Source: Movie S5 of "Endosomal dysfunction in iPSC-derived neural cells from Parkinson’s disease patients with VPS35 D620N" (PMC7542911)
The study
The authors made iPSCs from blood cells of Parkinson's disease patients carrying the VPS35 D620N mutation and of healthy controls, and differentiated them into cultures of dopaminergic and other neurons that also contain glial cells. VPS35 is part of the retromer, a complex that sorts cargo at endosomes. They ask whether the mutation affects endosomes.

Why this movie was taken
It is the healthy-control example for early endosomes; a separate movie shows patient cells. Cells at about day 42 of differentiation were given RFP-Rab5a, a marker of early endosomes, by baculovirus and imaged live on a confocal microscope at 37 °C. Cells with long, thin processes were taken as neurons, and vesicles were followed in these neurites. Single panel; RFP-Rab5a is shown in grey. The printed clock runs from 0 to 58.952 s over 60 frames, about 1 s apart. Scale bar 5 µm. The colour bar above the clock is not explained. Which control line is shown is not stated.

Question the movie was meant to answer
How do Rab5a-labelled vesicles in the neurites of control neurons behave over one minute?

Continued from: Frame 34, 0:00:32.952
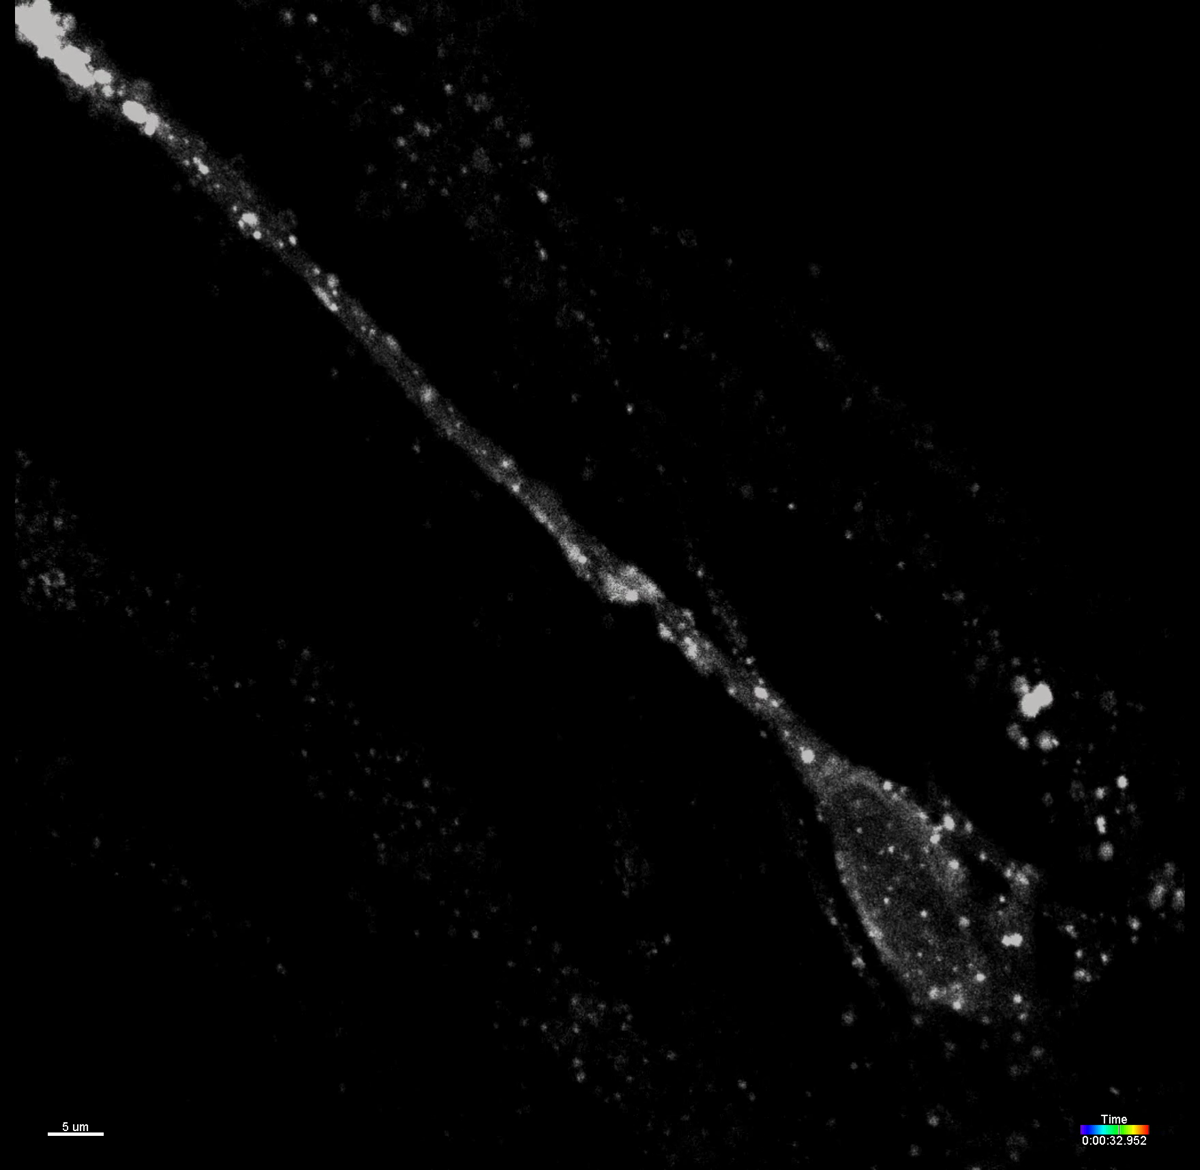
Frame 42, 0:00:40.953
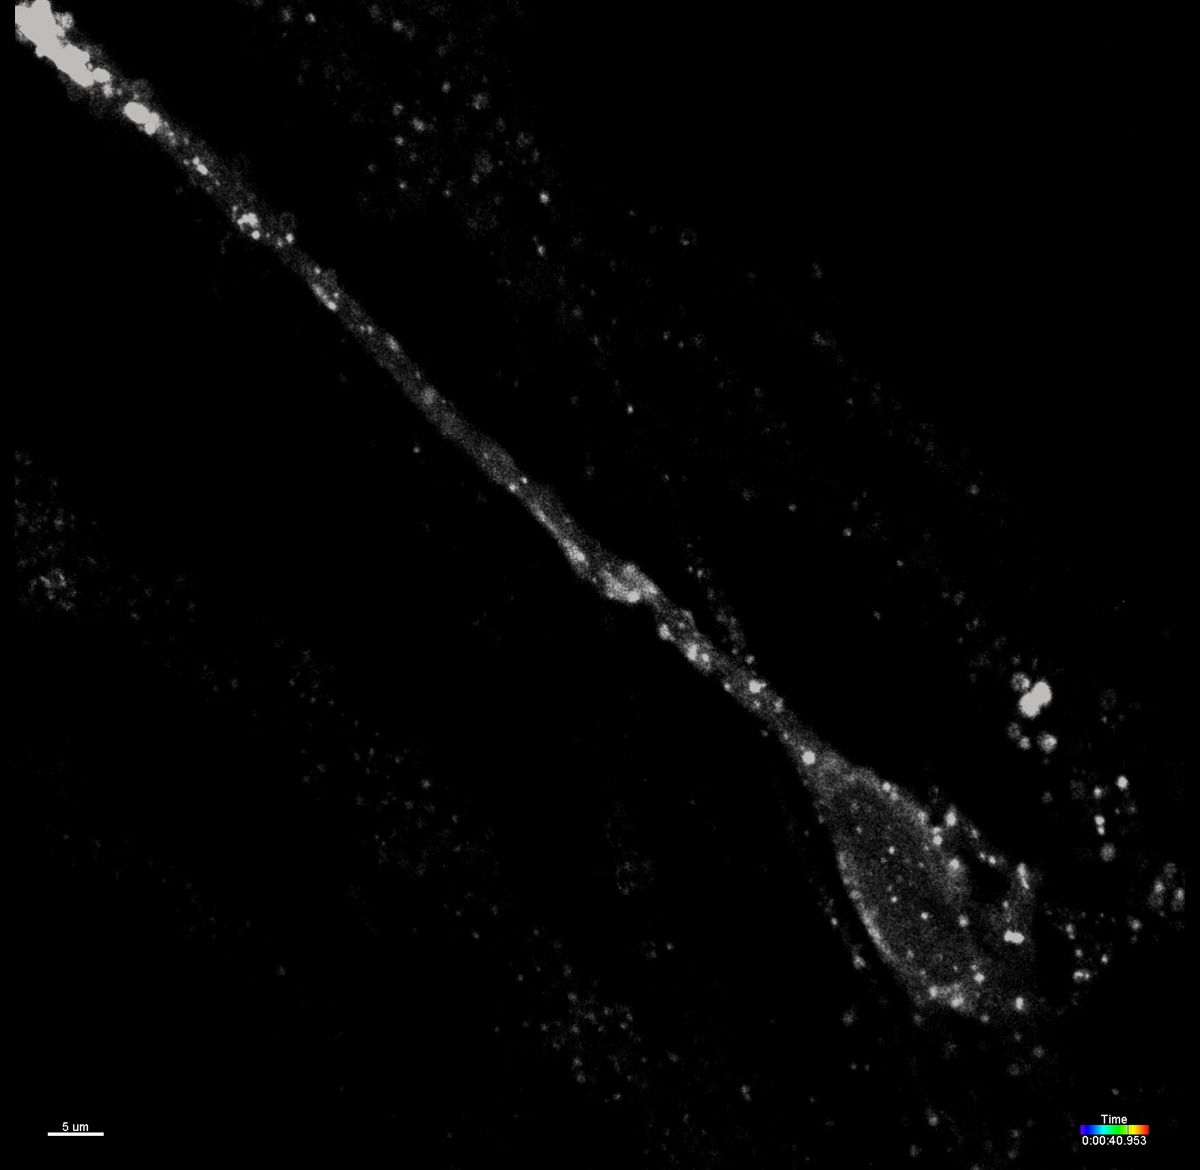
An early endosome on the far side of the swelling reverses direction, showing that one vesicle can be moved both ways. It runs about 3 µm away from the soma in 3 s, then turns without a visible pause and comes back about 5 µm in 5 s, passing close beside a parked endosome. Both legs proceed at roughly 1 µm/s. Such a switch fits opposing motors on one endosome, dynein and kinesin, or a change to a microtubule of the other polarity; the movie cannot tell which.

Nearer the soma, the small punctum that has been moving outward reaches the bright endosome midway between swelling and neurite base. It lies against it for several seconds and then can no longer be separated. Docking or fusion would look like this, as would overlap. That bright endosome itself shifts about 0.7 µm outward.

The endosome that had left the swelling stays with the next group, then emerges from its soma side in the last second. This group is therefore another stopping place.

The swelling's cluster and the large endosome at the neurite base hold their places. At the soma edge, the lower of the two bodies resolves into two adjoining puncta, suggesting clustered endosomes rather than one fused compartment.

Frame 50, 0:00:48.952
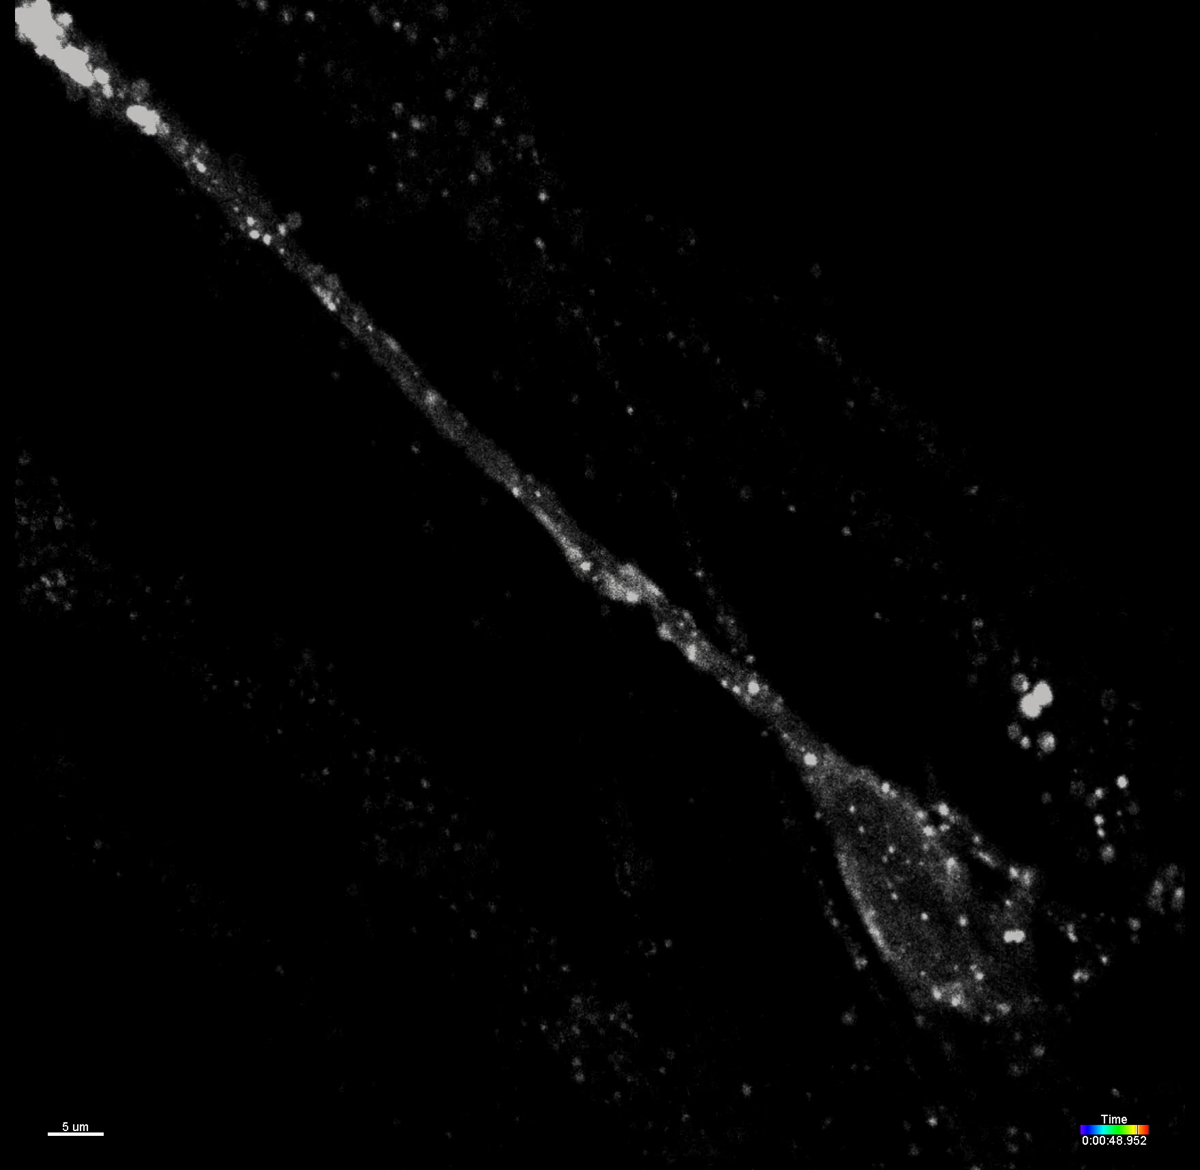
Two early endosomes complete inward runs of 2 to 3 µm and then park. The one that had stopped in the group beyond the swelling moves on at a little over 1 µm/s, meets a small parked endosome after about 3 s, and edges about 0.7 µm past it. The vesicle that had reversed direction travels about 2.5 µm farther inward in 3 s, then halts short of the swelling. Run, stop and run again is thus how endosomes progress along this neurite, probably as motors engage and release or as neighbours briefly hold the vesicle.

Elsewhere movement is local. In the outer neurite, a compact group loosens into a short string and one bright punctum now lies 1 to 2 µm closer to the soma; vesicles shifting in depth could look similar. At the outer edge of the swelling, another punctum moves nearly 1 µm inward.

The swelling keeps its cluster, and the bright endosome that had drifted outward between the swelling and the soma has stopped. At the soma edge, the upper body moves about 1 µm while its neighbours rearrange, fitting loosely associated endosomes. The pair at the rear of the soma stays together but is clearly resolved as two, which supports tethering without completed fusion.

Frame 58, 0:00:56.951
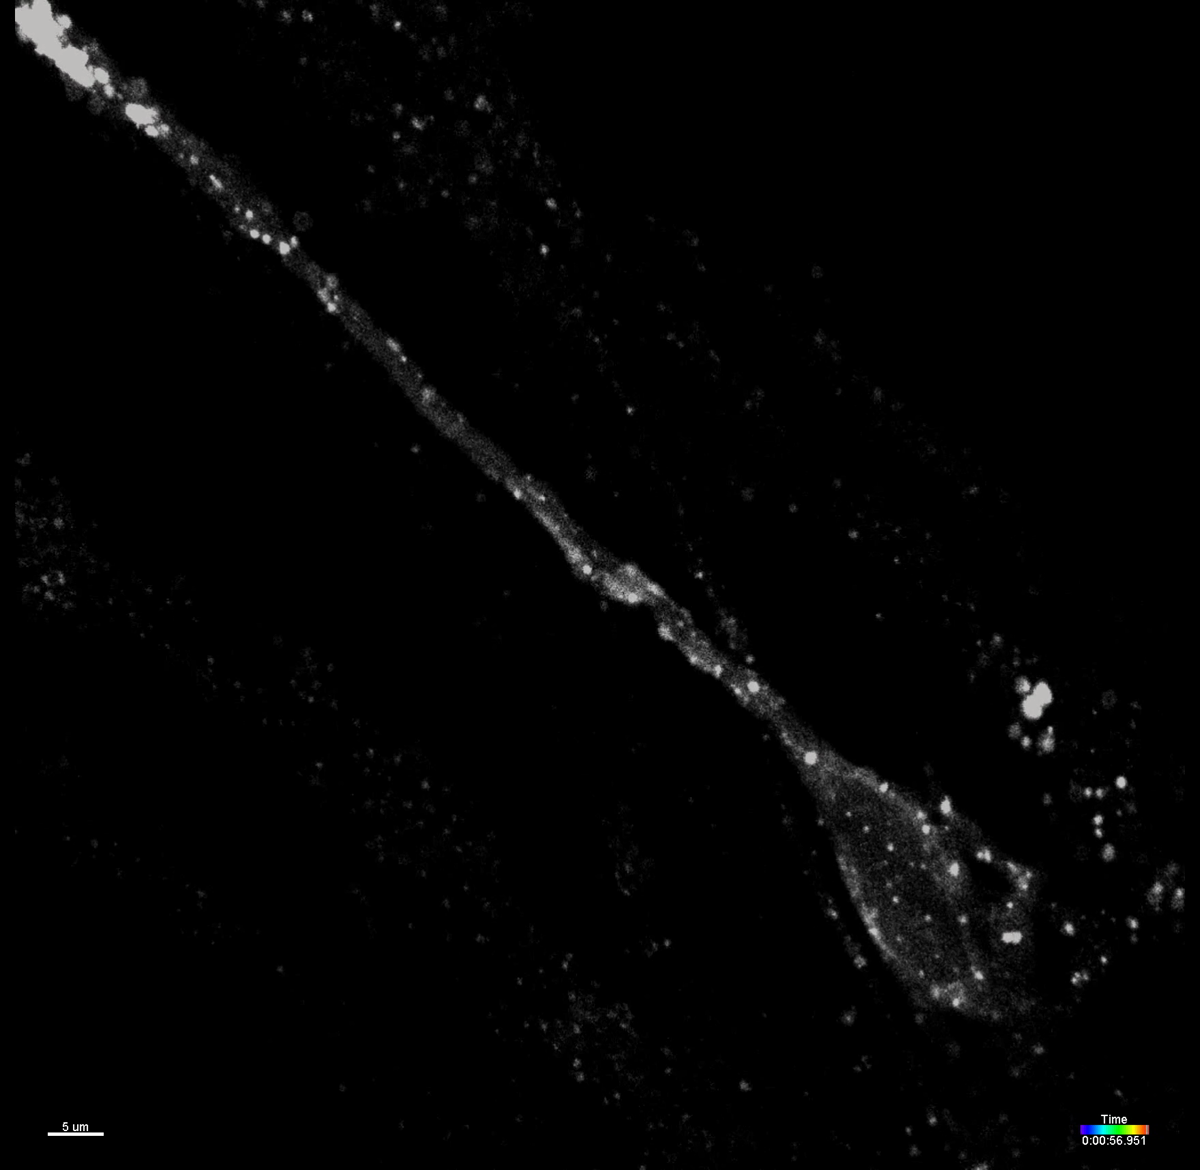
A long-parked early endosome in the outer neurite starts a fast run toward the cell body. It had kept its place beside a few neighbours since the start, then moves off and covers about 10 µm in 6 s, around 1.7 µm/s. It can be followed in every frame as it passes alongside the parked string and leaves it on the soma side, so a single vesicle makes the whole run. Dynein or another microtubule motor fits this speed. The string's own bright members barely shift, so a local group need not block traffic.

As the runner passes, a dimmer neighbour at the edge of the neurite jumps about 2.5 µm inward within a second, then slips back nearly 1 µm. It may be sharing the track or be caught briefly by a motor.

On the soma side of the swelling, the compact bright group separates: one member stays and another moves almost 2 µm inward in about 4 s. This accounts for the spot's loss of brightness better than focus change does.

The swelling's cluster stays put. The large endosome at the neurite base hardly moves, and the pair at the rear of the soma stays together.

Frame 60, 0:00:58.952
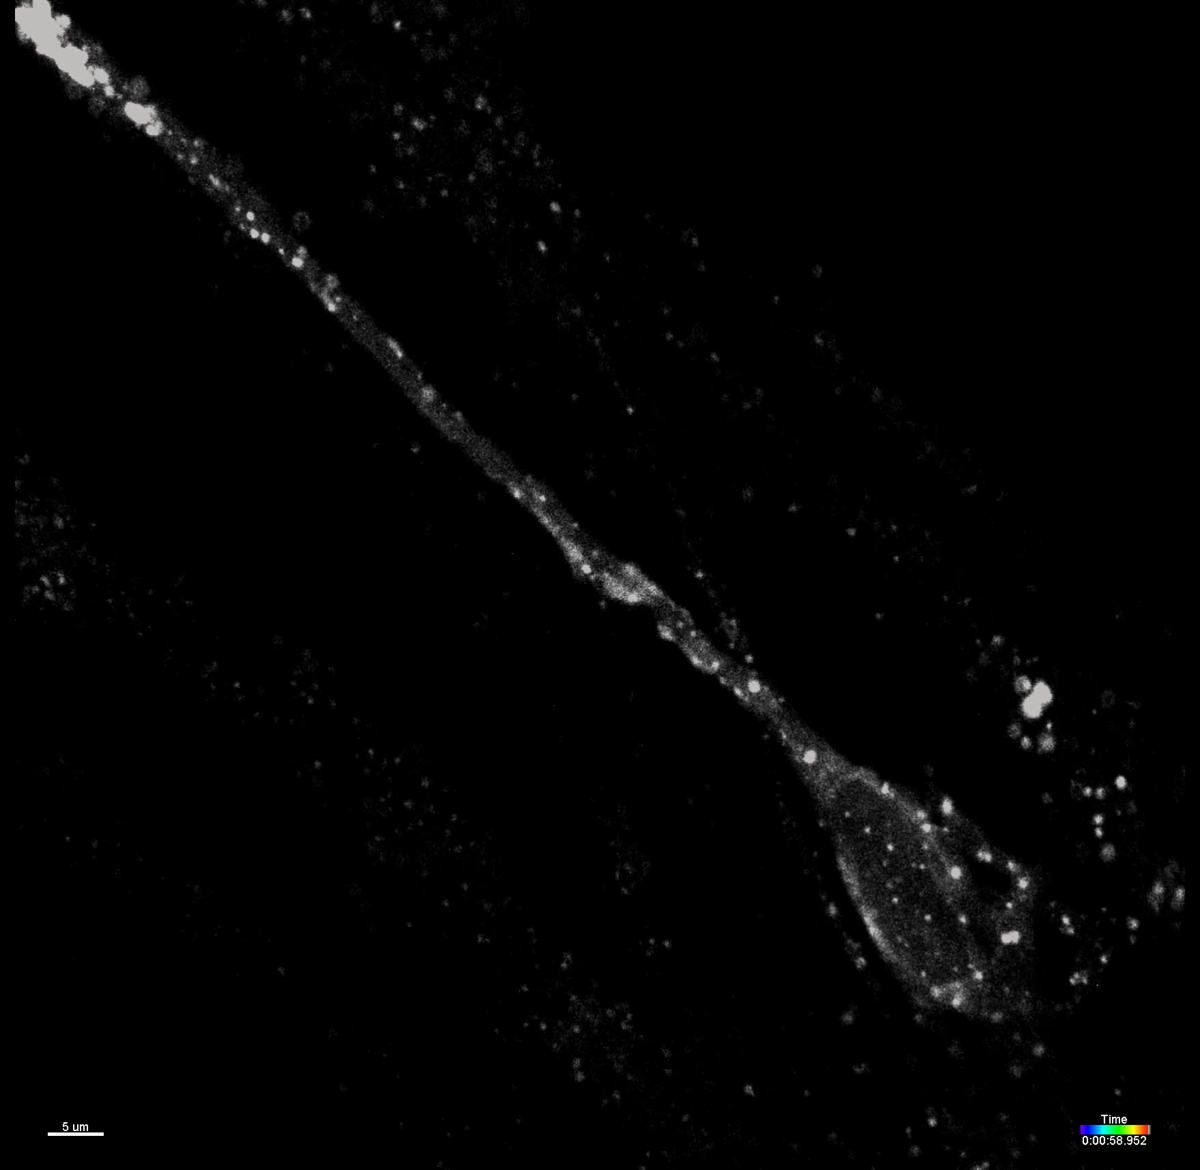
The early endosome in the outer neurite keeps moving toward the cell body. It pulls away from the parked string by about 1.7 µm in two steps (roughly 0.8 to 0.9 µm/s), about half its earlier speed. The string's other bright members do not shift, so the vesicle is moving along its track rather than with the neurite, probably pulled by a microtubule motor. The dimmer neighbour slips back slightly and then moves forward again, so it stays close to the runner without keeping step with it. The faint punctum uncovered behind them is a small parked endosome that the runner had hidden while passing; nothing has been shed.

On the soma side of the swelling, the small endosome that had separated from its group steps back about 0.4 µm, another short reversal. The swelling and the endosome at the neurite base are still, and the rear soma pair remains together but less clearly separated, which overlap could explain.

Over the minute, this control neuron combines a mostly parked endosome pool with local jostling, repeated inward runs, and less frequent outward movement and reversal. One neuron cannot define the control range or show what VPS35 D620N changes.

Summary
Early endosomes collect endocytosed cargo, and Rab5a marks their membrane. Microtubule motors probably carry them along this neurite, while tethering, crowding or motor disengagement hold them still. Most stay parked throughout: the large endosome at the neurite base barely moves, and clusters persist in the swelling and far end. The rest move in runs broken by stops. From 0 to about 17 s, one endosome runs toward the soma at roughly 0.8 to 1 µm/s and enters the swelling. It probably crosses, pauses at the soma-side edge, leaves at about 26 s, stops in the next group and moves on at about 41 s, some 30 µm in all. From about 10 to 19 s, three endosomes run inward one after another in the outer neurite at 2 to 2.7 µm/s and park. From about 33 to 44 s, another runs 3 to 4 µm outward, reverses and returns past its start. A small punctum near the soma moves about 6 µm outward in steps between 4 and 36 s. From about 51 s, a long-parked endosome runs about 12 µm inward past a parked string. No fusion or fission is clearly resolved.

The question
The movie largely answers this for one neurite. Most Rab5a vesicles stay parked or shift about a micrometre or less; a minority make runs of 2 to 14 µm, mostly toward the soma, at about 0.8 to 2.7 µm/s. Outward movement is rarer: one fast leg of 3 to 4 µm at about 1 µm/s, and slower stepwise travel. Rab5 endosomes in hippocampal axons likewise move both ways with an inward bias and a fast component near 1.9 µm/s (PMC6385319). The fast runs and the reversal can be followed frame by frame; identity through the swelling and the next group is probable only. Saturation, crowding and one-second sampling hide other events. The patient example also shows mostly parked endosomes and a fast inward run late in the minute, so single cells do not separate the genotypes. One neuron, with unknown process identity, cannot establish a normal range or show what VPS35 D620N changes.

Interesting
1. The swelling's cluster is a stopping place rather than a dead end. A vesicle enters, a spot advances through, pauses at the far edge for about 3 s, and a vesicle leaves at a similar or higher speed. The exit is clear; that it is the same vesicle is likely. The cluster fades by about 40%, but the rest of the neuron and neighbouring cells fade comparably, so bleaching explains this better than loss of Rab5a. Photoactivating single endosomes, with microtubule labelling, would test passage.

2. Three endosomes leave one small region within about 5 s and follow the same edge of the neurite to nearly the same stopping place. They could share a microtubule track and a local release signal. The sequence is clear; the shared track and signal are guesses. Faster imaging with labelled microtubules and dynein would test this.

3. Contact does not commit endosomes to fuse. A small punctum touches the large endosome at the neurite base for several seconds and leaves, and a pair at the soma's rear turns together yet resolves as two. Confidence is high for contact and separation at the base, low for tethering of the pair. EEA1 labelling and a content-mixing assay could separate tethering, fusion and chance proximity.

